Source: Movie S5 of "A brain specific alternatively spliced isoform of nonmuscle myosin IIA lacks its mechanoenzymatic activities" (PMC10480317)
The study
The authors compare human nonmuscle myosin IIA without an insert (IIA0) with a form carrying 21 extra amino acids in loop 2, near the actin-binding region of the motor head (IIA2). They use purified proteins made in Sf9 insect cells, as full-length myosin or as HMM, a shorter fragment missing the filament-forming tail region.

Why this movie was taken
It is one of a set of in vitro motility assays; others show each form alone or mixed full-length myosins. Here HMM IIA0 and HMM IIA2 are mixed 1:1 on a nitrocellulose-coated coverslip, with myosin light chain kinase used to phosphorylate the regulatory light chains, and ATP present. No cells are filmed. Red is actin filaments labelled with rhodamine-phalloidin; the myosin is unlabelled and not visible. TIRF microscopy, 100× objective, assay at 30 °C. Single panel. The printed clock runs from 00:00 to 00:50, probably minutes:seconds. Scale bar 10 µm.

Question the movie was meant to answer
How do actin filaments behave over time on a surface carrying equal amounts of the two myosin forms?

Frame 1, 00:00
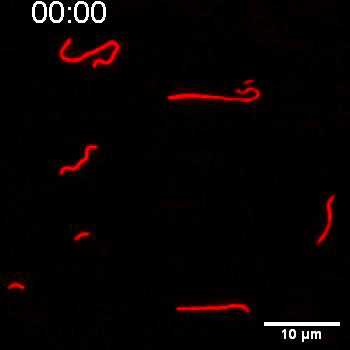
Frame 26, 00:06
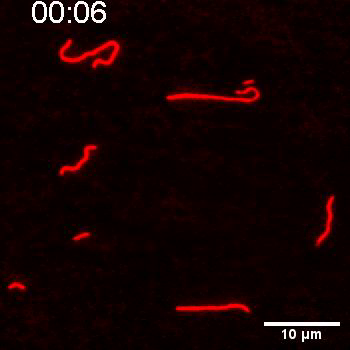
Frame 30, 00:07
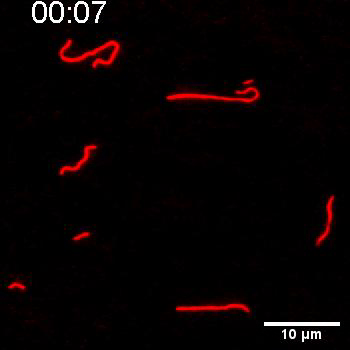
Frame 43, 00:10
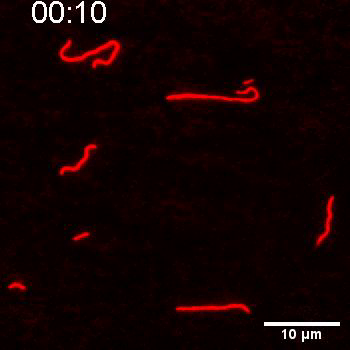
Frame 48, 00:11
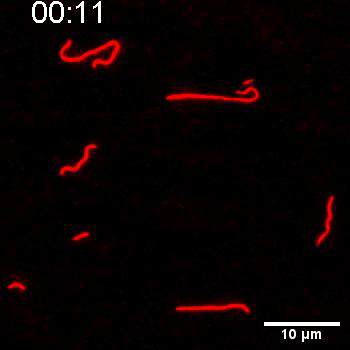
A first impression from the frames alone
Creep on the mixed surface is directed and nearly constant, so it looks like braked gliding rather than arrest or relaxation. Seen: the hooked filament's straight end advances about 0.8 µm along its own axis. It gains roughly 0.3 µm by 00:14, about 0.5-0.6 µm by 00:27 and about 0.75 µm by 00:40, with no obvious decay or reversal. The lowest filament's two ends shift the same way by about 0.4-0.5 µm. Inference: elastic relaxation of a pinned filament should slow as strain runs out, whereas motors pulling against long-lived attachments give steady axial motion. The companion IIA2-alone surface was described as still, so the residual motion would be the IIA0 contribution under an IIA2 brake. The summary reports the total creep, but the steady time course is the stronger clue to its cause.

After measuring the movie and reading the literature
Mixed motors drag actin slowly, not frozen
On a surface carrying a working and a nearly inactive form of the same myosin, seven tracked actin filaments kept creeping slowly instead of stopping, which is the slowed gliding the authors already reported.

What cannot be tested comes first: there is no ATP-free movie and the myosin is invisible, so what drives and what holds the filaments is inferred.

The creep itself is real. In this one field the straight end of the hooked filament advances about 0.75 µm over the 50 s clock, by centre-line tracing and by raw profiles at four intensity levels. The hook tip meanwhile is drawn back in the opposite image direction, so the filament slides along its own path. Both ends move the same way in 4 of 5 long filaments; the curl is held at one end. The two short filaments also shift but rotate as well. Drift is about 20-30 nm, and brightening cannot move both ends the same way.

The same measurement on IIA2 alone gives medians of 0.29 (HMM, 10 filaments) and 0.52 (full length, 5 filaments) nm per clock-second, against 9.1 on average here. In the full-length mixture, 6 of 7 filaments exceed the largest HMM IIA2 value, more weakly.

The first reader argued that steadiness rules out elastic relaxation. That is too strong. Speed is similar in both halves in 4 of 7 filaments; one slows and two speed up. A decaying fit is favoured in one of seven, but in the others linear motion and very slow decay cannot be told apart. I therefore ran a more direct test. Relaxation should reduce bending. It rises in 4 of 5 long filaments and falls in the zigzag. Contour length drops 2-3% in three filaments, partly perhaps from hidden small buckles or trace error. Together with the still IIA2 surfaces this makes braked gliding the best explanation, about 88%.

It is also the paper's own conclusion. With this movie the authors report 21.4 ± 8.35 nm/s, against 274 for IIA0 and 0.24 for IIA2, and describe IIA2 as a tethering negative regulator with very low ATPase. Braking by nonfunctional heads is already known in this assay. Only the time courses and bending are extra.

One warning: the time base is inconsistent. The clock gives 1 s per image, the supplement 2 s, Methods 1 or 5 s, and S1 would glide much too fast on its clock. On either the clock or the supplement interval this field is slower than the published mean, but seven filaments cannot challenge 95. The directions and the shapes of the curves do not depend on this; the absolute speeds do.

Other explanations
1) Elastic relaxation of pinned filaments, about 8%. For: edge decelerates (tau 50 s), zigzag straightens, one curl end is fixed. Against: bending rises in 4 of 5 long filaments; lowest and short2 accelerate; bent filaments on IIA2 alone do not slide (the S3 arc, bending 4.88 to 4.82, slides -16 nm).
2) Stage drift, under 1%. For: several filaments go left or down. Against: net drift about 20-30 nm; the hook's two ends move in opposite image directions.
3) Brightening lengthening the filaments, under 1%. Against: it would push ends apart; result is independent of intensity level.
4) Flow or thermal creep, about 3%. Against: motion follows contours in different directions; IIA2-alone fields are still. No no-ATP movie exists to exclude it fully. One S3 filament (h) did shift about 80 nm, with decay.

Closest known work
Nearest: PMC10480317 (source, opened): the same movie and conclusion; left as new are only the time courses, the contour-following test and the rise in bending.
PMC6494787 (opened in passages): ATP-insensitive 'dead' heads are obstacles to sliding in this assay; same kind of brake, but skeletal HMM and not a splice form.
PMC5829915 (opened in passages): mixing NM2-A and NM2-B, or adding tails, tunes filament movement; same idea, different geometry.
PMC3887004 (search summary only, not opened): myosin IX loop 2 insert as an actin tether; related mechanism, different myosin.

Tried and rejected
Hook-tip jumps of 2.3 µm were an assignment error and excluded; curl frames whose trace closed a loop were dropped. The first control run crashed and was redone. My earlier reading that edge and curl both decelerate (dAIC 14 and 9, no allowance for correlated residuals) did not survive: only edge remains. The new-area speed estimate gave about 200 nm per image on the still S3 and was rejected; the short-particle tracker was truncated by its search radius. The centroid method cannot tell S5 (16 nm per image) from S3/S4 (13 and 27), because jitter dominates; it is used only for S1 and S2.

